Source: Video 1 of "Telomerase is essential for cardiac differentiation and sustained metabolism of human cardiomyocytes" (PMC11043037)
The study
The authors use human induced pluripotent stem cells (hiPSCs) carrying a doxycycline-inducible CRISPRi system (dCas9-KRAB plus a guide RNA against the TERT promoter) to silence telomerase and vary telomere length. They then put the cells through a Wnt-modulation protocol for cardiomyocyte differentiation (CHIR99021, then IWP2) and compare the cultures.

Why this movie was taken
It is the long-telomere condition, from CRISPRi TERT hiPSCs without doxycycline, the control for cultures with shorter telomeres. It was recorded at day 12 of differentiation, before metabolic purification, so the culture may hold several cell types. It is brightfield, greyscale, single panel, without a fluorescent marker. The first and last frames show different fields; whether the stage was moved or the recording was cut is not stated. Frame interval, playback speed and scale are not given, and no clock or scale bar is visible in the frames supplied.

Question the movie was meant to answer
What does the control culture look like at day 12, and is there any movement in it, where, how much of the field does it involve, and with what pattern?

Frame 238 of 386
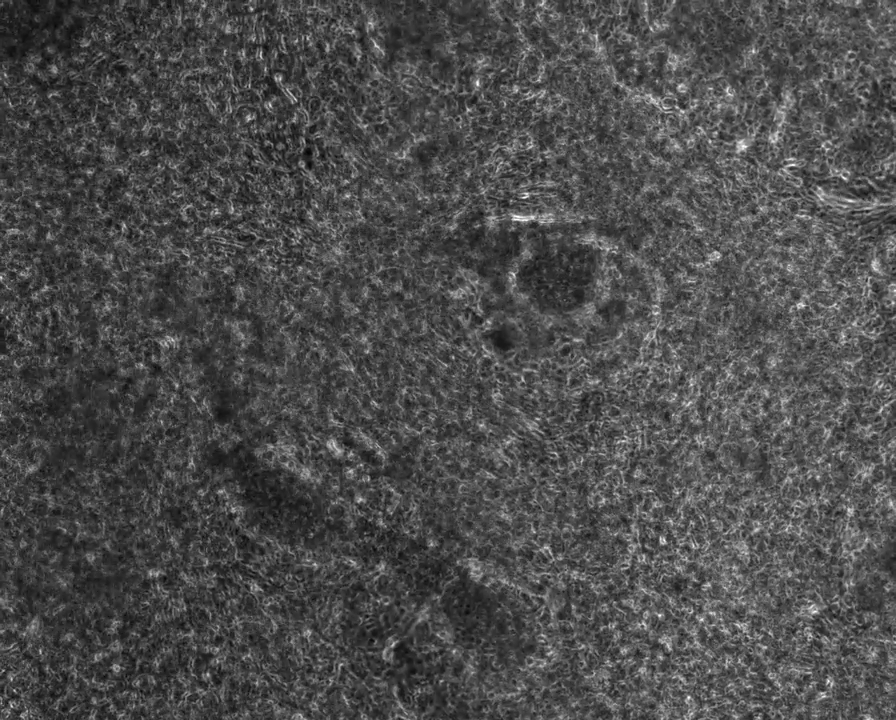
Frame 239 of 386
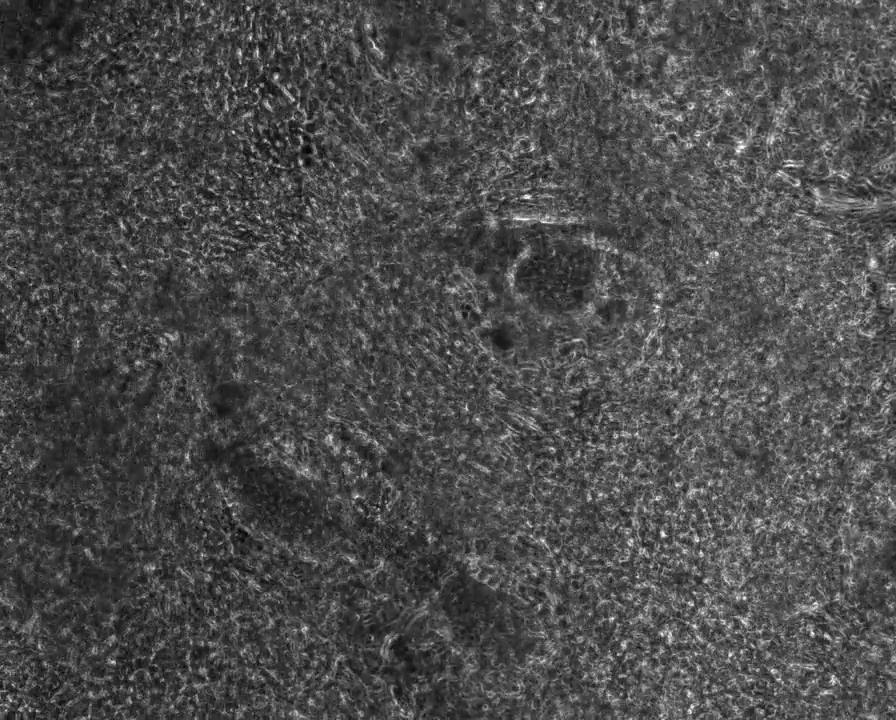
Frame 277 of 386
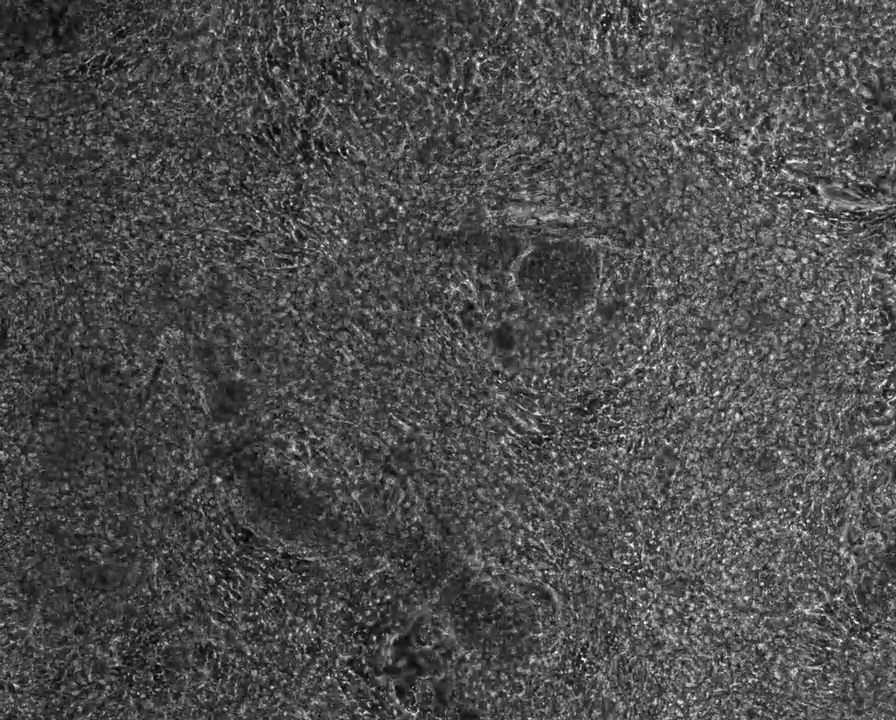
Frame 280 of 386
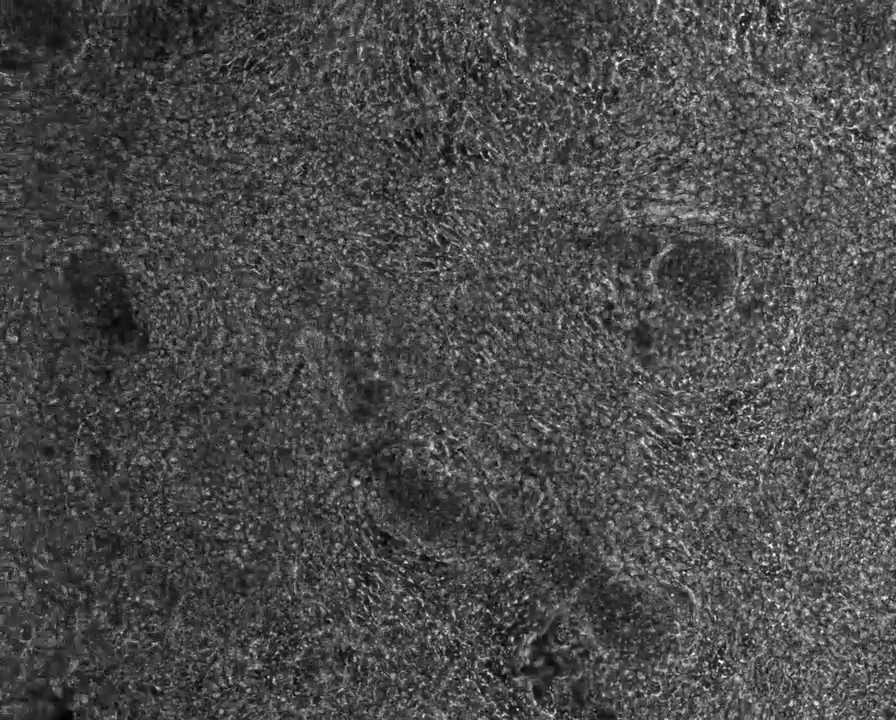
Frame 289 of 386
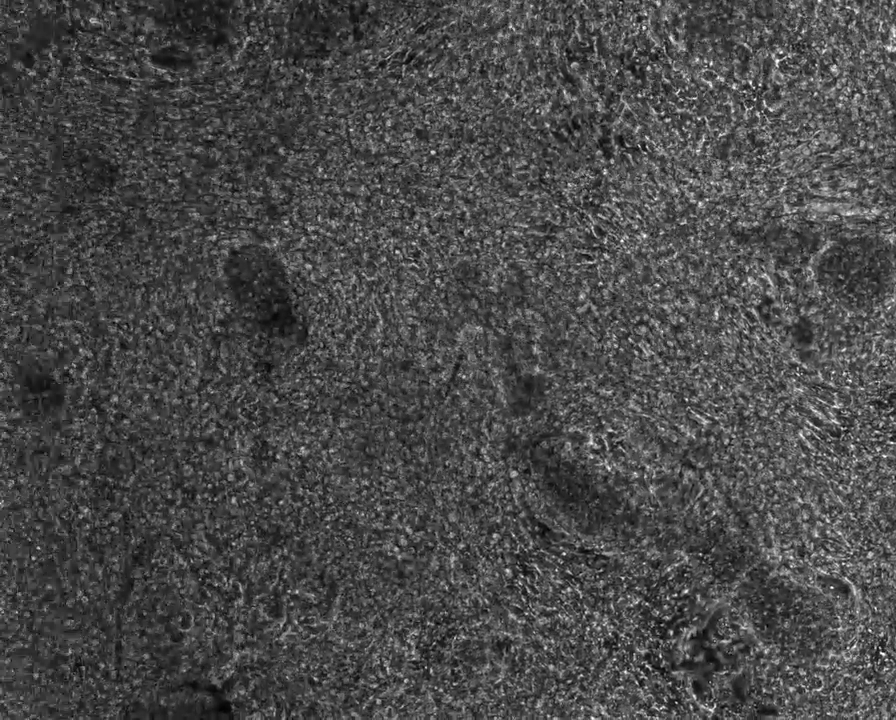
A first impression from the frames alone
The same tissue beside the broken band leads several beats, including after the stage has moved it to another part of the picture. Seen: the band region is displaced first, the coarse patch or elongated mound follows, and the band is nearly back while they are still displaced (210-215, 255-260, 299-306, 344-351). The stage move at 278-292 shifts the band within the picture, yet it still leads. The order therefore belongs to the tissue and not to picture position. Known: sheets of hiPSC-derived cardiomyocytes can be excited from a leading site through gap junctions. Inference: a fixed pacemaker lies in or near the band, or on its far side. The two followers lie in different directions from the band but not opposite ones, so a plane wave arriving from outside would also fit. The band's early return could also be a passive pull by tissue that contracts later.

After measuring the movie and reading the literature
Heart-cell sheet moves in a fixed order
In a beating sheet of lab-grown human heart cells, tissue around a dark band moved before tissue further up and left in all six beats measured, but tissue to the right of the band had started even earlier in all six, so the band is not shown to be where the beat begins.

Electrical timing, cell identity and the tissue outside the picture could not be tested, so no pacemaker can be shown from this movie. What can be shown is an order of movement. The control culture contracts as a sheet, and I followed its displacement in 64-pixel blocks, using pictures with new content. In 6 of 6 beats the band is well into its movement in the first moving picture while the coarse patch has reached only 10-14% of its maximum; the mound lags in 3 of 3. The band also returns sooner. Removing slow creep before each beat leaves the patch order unchanged, 6 of 6.

The order stays with the tissue. Correcting for the 304-pixel stage move gives a rank agreement of 0.98 between early-movement maps, against 0.77 uncorrected; within rows, 0.93 and 0.24. The stage moved sideways, so the vertical part is not independently checked. A large line-by-line camera delay is excluded by a shear test.

The band is not the first tissue to move. In the rows crossing most of it, tissue 250-450 pixels to its right is further advanced in 6 of 6 beats, and tissue to its left is behind in 6 of 6; the band's lower end precedes its top in 6 of 6. Fitted onset sources lie outside the picture in 6 of 6 beats but are poorly bounded. I therefore favour a front entering from the lower or right side, which the first reader had allowed for.

Several results limit that. Return times do not follow the same direction: the right side returns later in two beats, is mixed in one, and is earlier or mostly so in three. Tissue on the right is being stretched as stretch-3 beats start, so it may be pulled. The lower tip of the band shortens in the first moving picture in all six beats while the band top stretches, which would suit a site at the tip; but that tip also shortens slowly between beats. Stretch 3 repeats less well than stretch 4.

Of two sister movies, the reversed-telomere one beats weakly, with a direction in one of two stretches tested; the short-telomere one moves too little and was not tested for order.

The source paper, in the parts read, uses the video only to show beating. Ordered contractile waves and passively moved tissue in unlabelled iPSC-cardiomyocyte cultures are published (PMC5583397), as is mismatch between electrical and mechanical order (PMC7511828). The observation is sound; the phenomenon is ordinary.

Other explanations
1. Leading site at the lower tip of the band or just below the field: about 20%. For: that tip shortens in the first moving picture in 6/6 beats (area strain -0.8 to -2.8%) while the band top is stretched in 6/6 (+0.3 to +1.3%); neighbours are drawn towards the lower edge. Against: the tip already shortens slowly before the beat (+0.6% at frame 220 to -3.4% at 234), so part is recoil; tissue to the right is displaced earlier in 6/6 beats.
2. Purely mechanical order, excitation nearly simultaneous with unequal local contraction: about 12%. For: widespread stretch before shortening; published hiPSC-CM sheets where contraction order did not match electrical order (PMC7511828). Against: coherent onset gradients that stay with the tissue. Displacement alone cannot exclude it.
3. Fixed pacemaker in the body of the band: about 6%. For: it leads the patch 6/6. Against: right-hand tissue precedes it 6/6; its top and middle do not shorten consistently at onset.
4. Artefact (held pictures, rolling shutter, focus): about 2%. All regions in one picture share a time; shear test negative; order stays with tissue. Focus change does weaken stretch 3.

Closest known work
Nearest: PMC5583397 (opened by passages). Optical flow on unlabelled iPSC-cardiomyocyte cultures: contractile waves through adjacent centres, progressively delayed phases, and separation of active shortening from passively moved tissue. Same: brightfield, ordered regional motion, passive caveat. Differs: other cultures, no telomere line.
PMC7511828 (opened by passages): hiPSC-CM sheets; spontaneous excitation spreads unidirectionally from a region, contraction starts at multiple sites, possible passive stretch. Differs: field potentials recorded, and shows mechanical order need not follow electrical order.
PMC4452796 (opened by passages): neonatal rat monolayers, calcium activation maps with restricted initiation sites. Differs: species, calcium.
PMC8886216 (opened by passages): beating-cell video with 100-160 ms delays between clusters. Differs: the order changes between beats.
PMC10487143 (not opened; abstract): review of optical mapping in iPSC-derived monolayers.
What is left as new: only that this particular culture shows it, in six beats of one movie.

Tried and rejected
Held-picture artefact: only new pictures used. Rolling shutter: strip shear test. Picture-position effect: registered against unregistered maps. Slow creep as the cause of the order: subtracted, order unchanged 6/6. Strain as direct proof of active onset: rejected because the same trend runs through diastole. Return time as support for a right-hand origin: failed, mixed between beats. Point-source fits: too poorly bounded, and beat 236 return falls inside the field. One wave across the whole strip: not claimed, plane fits in stretches 1 and 2 are weak (onset R2 0.09-0.46). Speed: no scale or clock.

